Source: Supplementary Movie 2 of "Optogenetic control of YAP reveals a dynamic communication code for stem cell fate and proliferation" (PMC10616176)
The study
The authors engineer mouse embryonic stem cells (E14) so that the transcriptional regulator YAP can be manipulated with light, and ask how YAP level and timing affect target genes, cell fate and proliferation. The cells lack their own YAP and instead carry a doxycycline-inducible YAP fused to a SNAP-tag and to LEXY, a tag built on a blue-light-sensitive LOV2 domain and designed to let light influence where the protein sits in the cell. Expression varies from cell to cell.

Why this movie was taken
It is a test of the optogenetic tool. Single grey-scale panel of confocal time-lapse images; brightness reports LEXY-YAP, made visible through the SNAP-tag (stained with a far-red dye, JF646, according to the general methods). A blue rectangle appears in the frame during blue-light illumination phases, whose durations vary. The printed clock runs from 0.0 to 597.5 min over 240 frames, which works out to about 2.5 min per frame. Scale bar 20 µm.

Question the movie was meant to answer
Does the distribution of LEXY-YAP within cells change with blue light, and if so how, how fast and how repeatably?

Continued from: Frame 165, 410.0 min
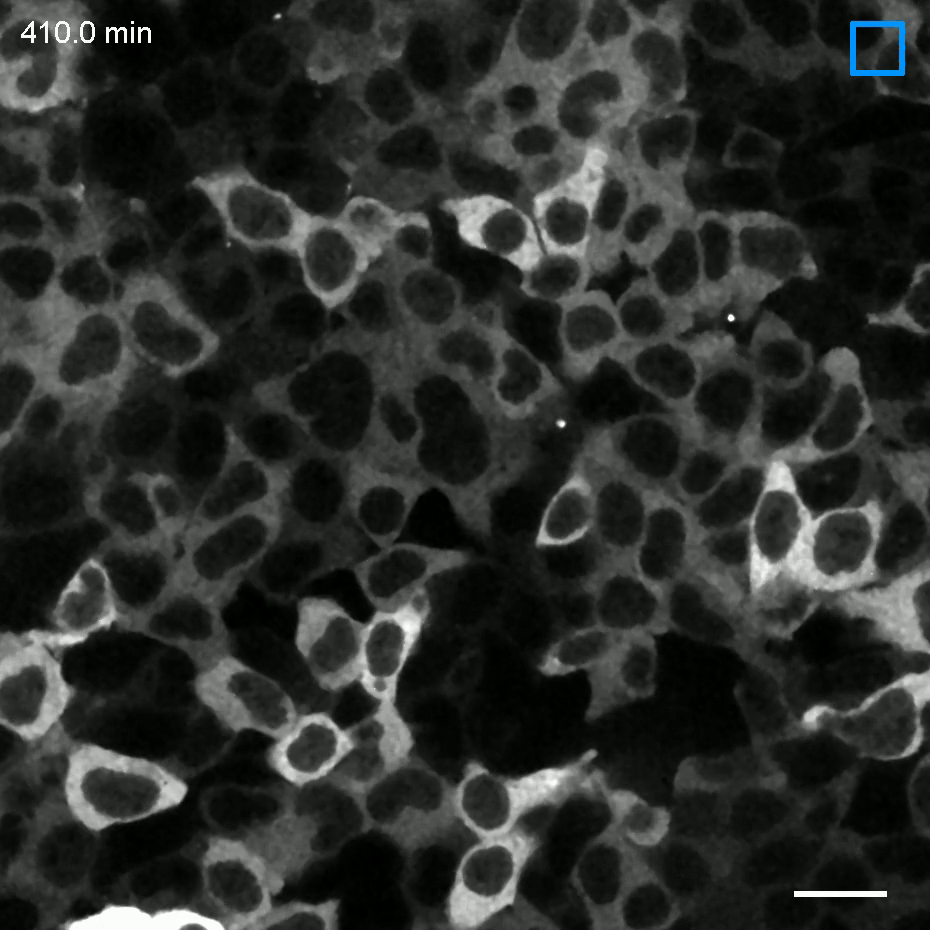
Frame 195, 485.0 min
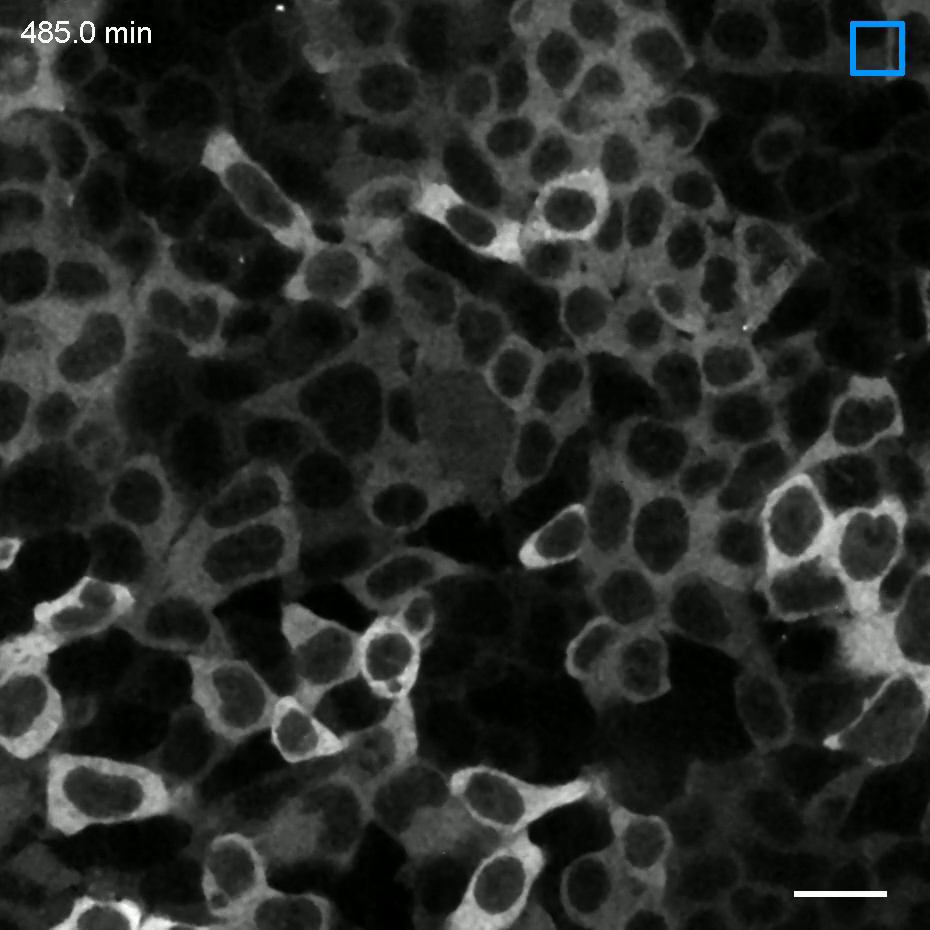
Export keeps LEXY-YAP in its low-nuclear steady state under blue light that now seems to have lasted about 150 min, the longest hold so far. Interphase nuclei remain dark and sharply bounded through 485 min while cells migrate and reshape. The balance therefore shows no sign of adapting, even though new LEXY-YAP is presumably still being made under doxycycline and must be kept out too. The two bright neighbours in the close-up retain more nuclear protein than dimmer cells, without clear further filling, even as one nucleus becomes more indented.

The large central cell is the clear exception. Its big nucleus, kidney-shaped at 410 min, stays depleted through 472.5 min, then gives way to a smooth, uniform cell body by 485 min while neighbouring nuclei remain dark. LEXY-YAP has probably mixed after envelope breakdown at mitotic entry. Failed export is less likely because the nuclear outline has vanished too, but division is not yet visible.

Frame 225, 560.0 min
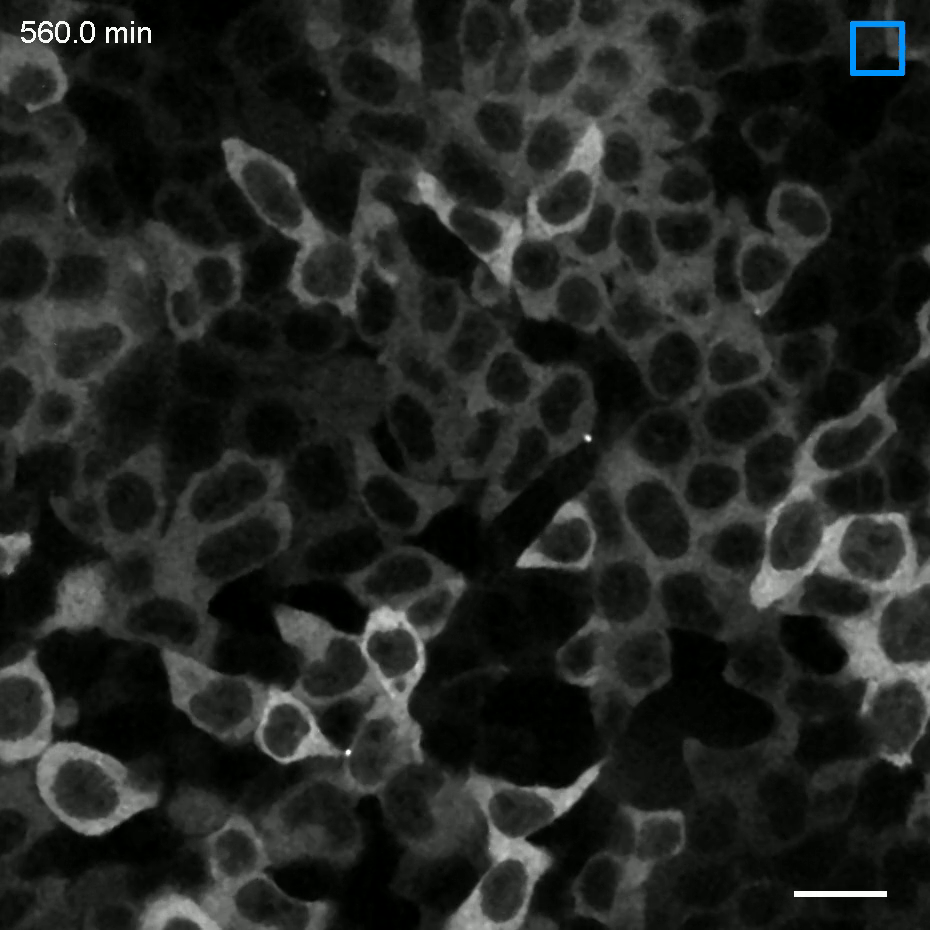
Export keeps LEXY-YAP in its low-nuclear steady state under light that has apparently lasted about 225 min, the longest hold yet. Interphase nuclei stay depleted to 560 min without visible drift, although bright cells still retain more nuclear protein than dim ones.

Mitosis overrides this locally. The bright left-hand cell keeps an indented, depleted nucleus through 510 min; it turns ragged at 522.5, and by 535 LEXY-YAP fills a rounding cell evenly, as expected after envelope breakdown. The cell is dimmer at 560 min, probably leaving the focal plane, and its division is not seen. The triangular cell at the upper right, ragged-nucleated at 485 min, is round and uniform by 497.5. Two apparent daughters have depleted nuclei by 535, so nuclear export recovers after division even under unbroken light.

The large central cell stays uniform through about 522.5 min, then gives way to smaller nucleated cells, probably including daughters. Its large-nucleus neighbour becomes uniform by 547.5, possibly also in mitosis.

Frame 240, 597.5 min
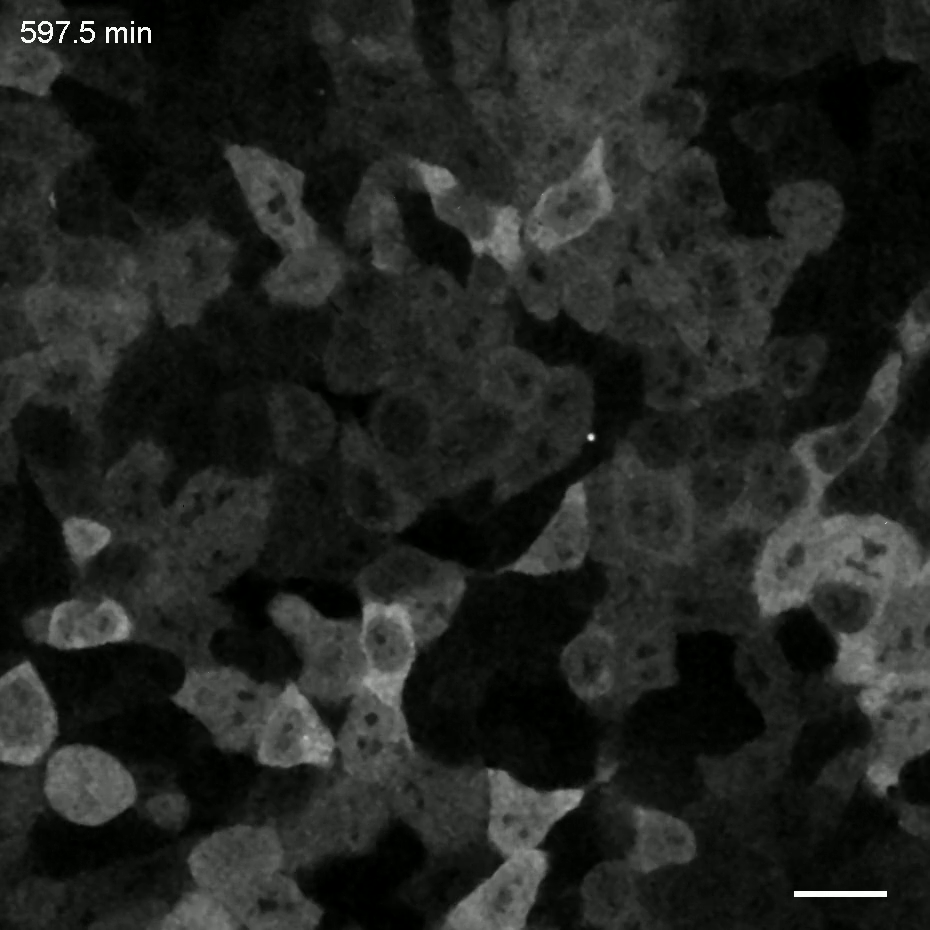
Import refills most interphase nuclei after roughly four hours of light, the longest hold in the movie, so prolonged export leaves the LEXY-YAP switch reversible. Nuclei are still depleted under light at 572.5 min; by 580, in the dark, they have regained about two thirds of a dimmer cytoplasm around dark, probably nucleolar, patches, and they level off near 585–590 min at a little under 80%, with little change to 597.5. Refilling starts as promptly as after short exposures but then slows earlier and ends slightly lower than the 85–90% reached before, perhaps because the resting balance has shifted, although the fading signal makes so small a difference uncertain. YAP again approaches equality rather than concentrating in nuclei. A few cells, including the spindle-shaped one at upper centre, keep a cytoplasmic excess.

The large bright cell at lower left still shows its nucleus and nucleoli at 585 min, but is uniform by 590 and round by 597.5, probably entering mitosis. The bright mitotic cell above it is replaced by a small oval cell and, later, a triangular one, possibly its daughters. The oval cell's dimmer nuclear region would fit a young nucleus still refilling.

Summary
LEXY-YAP shuttles continuously between nucleus and cytoplasm, and blue light tips this balance toward export. In other work, light exposes LEXY's export signal to CRM1 (PMC4748110). In the dark, most interphase nuclei approach 80–90% of their cytoplasmic level, with probable nucleoli excluded (0, 120, 195 min).

Under light, nuclei fall to about a quarter or a third of the cytoplasm, which brightens. There are seven marked light phases, of about 5, 10, 15, 30, 60, 120 and 240 min (5–7.5, 25–32.5, 50–62.5, 80–107.5, 125–182.5, 200–317.5 and 335–572.5 min). Nuclei stayed depleted throughout each hold; nuclei followed individually through the long holds showed no drift. They refilled every time, slightly less fully after four hours.

Mitosis overrides the light. Cells such as the large oval one (130–147.5 min) become uniform, round up and divide, probably because envelope breakdown mixes the compartments; daughters later exclude LEXY-YAP again. Labelled signal falls by more than half by the end, yet the switch still works. The movie shows location only, not target-gene activity or fate.

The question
Yes: blue light moves LEXY-YAP from nucleus to cytoplasm, reversibly, in nearly all interphase cells and in proportion to their expression. Most of the nuclear pool leaves within one 2.5-min frame (77.5–80, 122.5–125, 197.5–200, 332.5–335 min), followed by a tail of about 2.5–5 min. Nuclei already dip by a few per cent in the last frame before each marker, so real light onset probably precedes the first marked frame slightly. Half of the return takes about 5 min, with 80–90% of the cytoplasmic level after 10–12.5 min (62.5–75 min). The first six returns nearly superimpose; the last begins as fast but levels off just under 80% (590 min). Export onsets showed no fatigue.

The movie answers direction and repeatability clearly, and speed approximately: sampling is too coarse for export rates. Without a light-insensitive LEXY control or CRM1 inhibition, it does not prove the mechanism.

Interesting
First, new nuclei regain light-driven export quickly: the left-hand daughters excluded LEXY-YAP 8–10 min after division and then refilled about as fast as the colony (110–117.5 min), as did the lower bright pair (185–195 min). Only some young nuclei, such as one of the upper pair and one small cell at 327.5 min, lagged, so a general delay of import is not supported. Test: mark envelope and cell-cycle stage, then fit import and export rates against time since division, with an inert LEXY cargo as control.

Second, some interphase cells repeatedly refilled less, including the notched-nucleus and cap-shaped cells (about 65–80% at 75 and 117.5 min). Both later entered mitosis (about 165 and 145 min), so cell-cycle stage could contribute, besides Hippo phosphorylation or anchoring. The pattern is fairly sure but modest, the cause a guess. Test: inhibit LATS or use a phosphorylation-resistant YAP, and track individual cells by cycle stage.

Third, signal fades over ten hours (compare 0 and 597.5 min). Bleaching, dilution by growth and division, or YAP turnover could explain it, and if free dye was washed out, newly made YAP would be invisible. Fading is certain, its cause unknown. Test: chase with a second SNAP dye, with and without light, alongside bleaching controls.

